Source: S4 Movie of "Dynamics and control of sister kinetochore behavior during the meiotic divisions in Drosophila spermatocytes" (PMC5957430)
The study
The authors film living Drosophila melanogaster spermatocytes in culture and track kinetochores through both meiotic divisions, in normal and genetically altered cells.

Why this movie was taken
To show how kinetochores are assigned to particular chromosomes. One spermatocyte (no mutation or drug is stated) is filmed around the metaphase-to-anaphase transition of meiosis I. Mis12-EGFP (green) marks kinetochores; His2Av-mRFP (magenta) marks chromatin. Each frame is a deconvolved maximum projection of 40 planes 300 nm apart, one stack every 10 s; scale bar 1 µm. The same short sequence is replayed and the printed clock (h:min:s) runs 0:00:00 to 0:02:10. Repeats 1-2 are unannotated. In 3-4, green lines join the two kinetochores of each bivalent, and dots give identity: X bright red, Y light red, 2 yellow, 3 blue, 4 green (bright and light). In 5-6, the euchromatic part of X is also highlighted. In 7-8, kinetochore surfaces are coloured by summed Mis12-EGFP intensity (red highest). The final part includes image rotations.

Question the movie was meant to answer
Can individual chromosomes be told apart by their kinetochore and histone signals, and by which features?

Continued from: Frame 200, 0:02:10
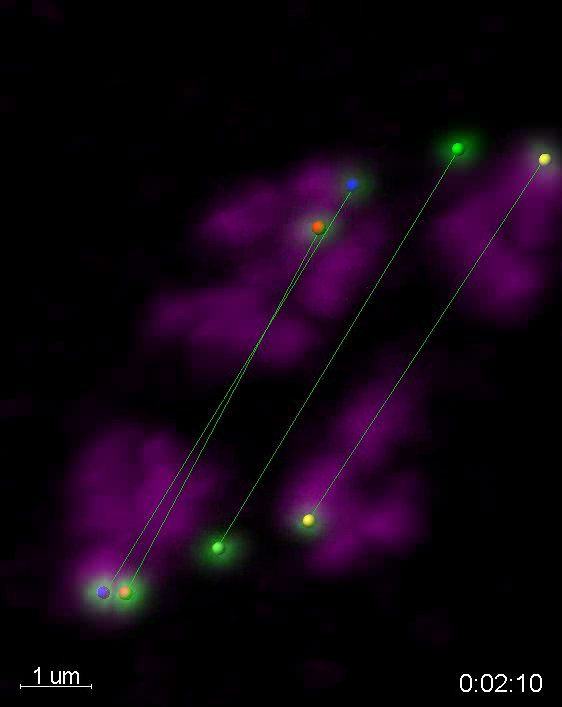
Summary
In this spermatocyte, homologs are held together while microtubules pull each homolog's fused sister kinetochores toward one pole. The one division is replayed; times are clock readings. At 0:00 four bivalents are linked, with eight Mis12 foci and the X euchromatin appearing beside Y. Shared rocking until about 0:46 probably reflects spindle or cell turning. From about 0:38 all four kinetochore pairs begin to lengthen, slowly at first, as expected if rising separase activity weakens the conjunction proteins. The chromosome 2 mass opens by 1:47. After 1:56 the two sets separate at about 3 to 4 µm/min in projection, and by 2:10 no chromatin bridge is visible. By 2:46 they are about 6 µm apart in projection, four foci per set, with the X arm trailing its kinetochore. The unlabelled spindle and separase are inferred. At 2:10 rotation of one stack raised the mean span from 4.8 to 6.2 µm, so the spindle axis is strongly tilted (roughly 50° in the original view): my projected spans and speeds are underestimates, and comparisons between bivalents are unreliable.

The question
Partly. X is clearest: its euchromatin is a separate rod that ends up trailing X's kinetochore on a faint neck. Y opposes X and has the highest summed Mis12 intensity at every time shown in repeats 7-8. Peak brightness is less safe: kinetochores of chromosomes 3 or 4 pass Y's peak in several of the 17 stacks, so partnership and position are needed too. Chromosome 4's kinetochores are almost bare of chromatin, clearest in the rotated 2:10 view. The overlay names 2 and 3, but I found no dependable feature separating them here; kinetochore span failed. From other work, chromosome 3 has more pronounced pericentromeric histone blobs than chromosome 2 in early prometaphase I (PMC9359577). Here one chromosome 3 kinetochore carries a bright knot, but both chromosome 2 kinetochores have knots too. No independent chromosome label confirms any identity, and only one cell is shown.

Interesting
1. X euchromatin appears beside Y and later trails X behind a thin, faint neck. X heterochromatin beside the rDNA pairing site may act as a flexible tether. The rotated 1:50 view puts the rod nearer X, so how far it was really drawn across is unknown. Moderately sure of the trailing, unsure of the crossing; tag the rDNA and X euchromatin live and measure in 3D, or film X chromosomes with deleted or moved rDNA.

2. Chromosomes 3 and usually 4 also carry brighter Mis12 on the Y-facing side, but chromosome 2 does so steadily only in late anaphase. One pole's kinetochores may load more Mis12, or imaging depth may favour them, though depth alone should not spare chromosome 2. Low confidence; compare summed intensity with depth across many cells, including XO males. If Y alone matters, the bias should not extend to autosomes.

3. Bivalents lengthen together for about a minute before a clear gap appears. Homolog linkages may fail progressively rather than snap. Moderately sure of the lengthening, less of the cause. UNO with its separase site mutated is known to block separation, leaving chromatin bridges (PMC7529252); measuring 3D kinetochore distances with tagged conjunction proteins in such cells would show whether the early lengthening also needs UNO cleavage.

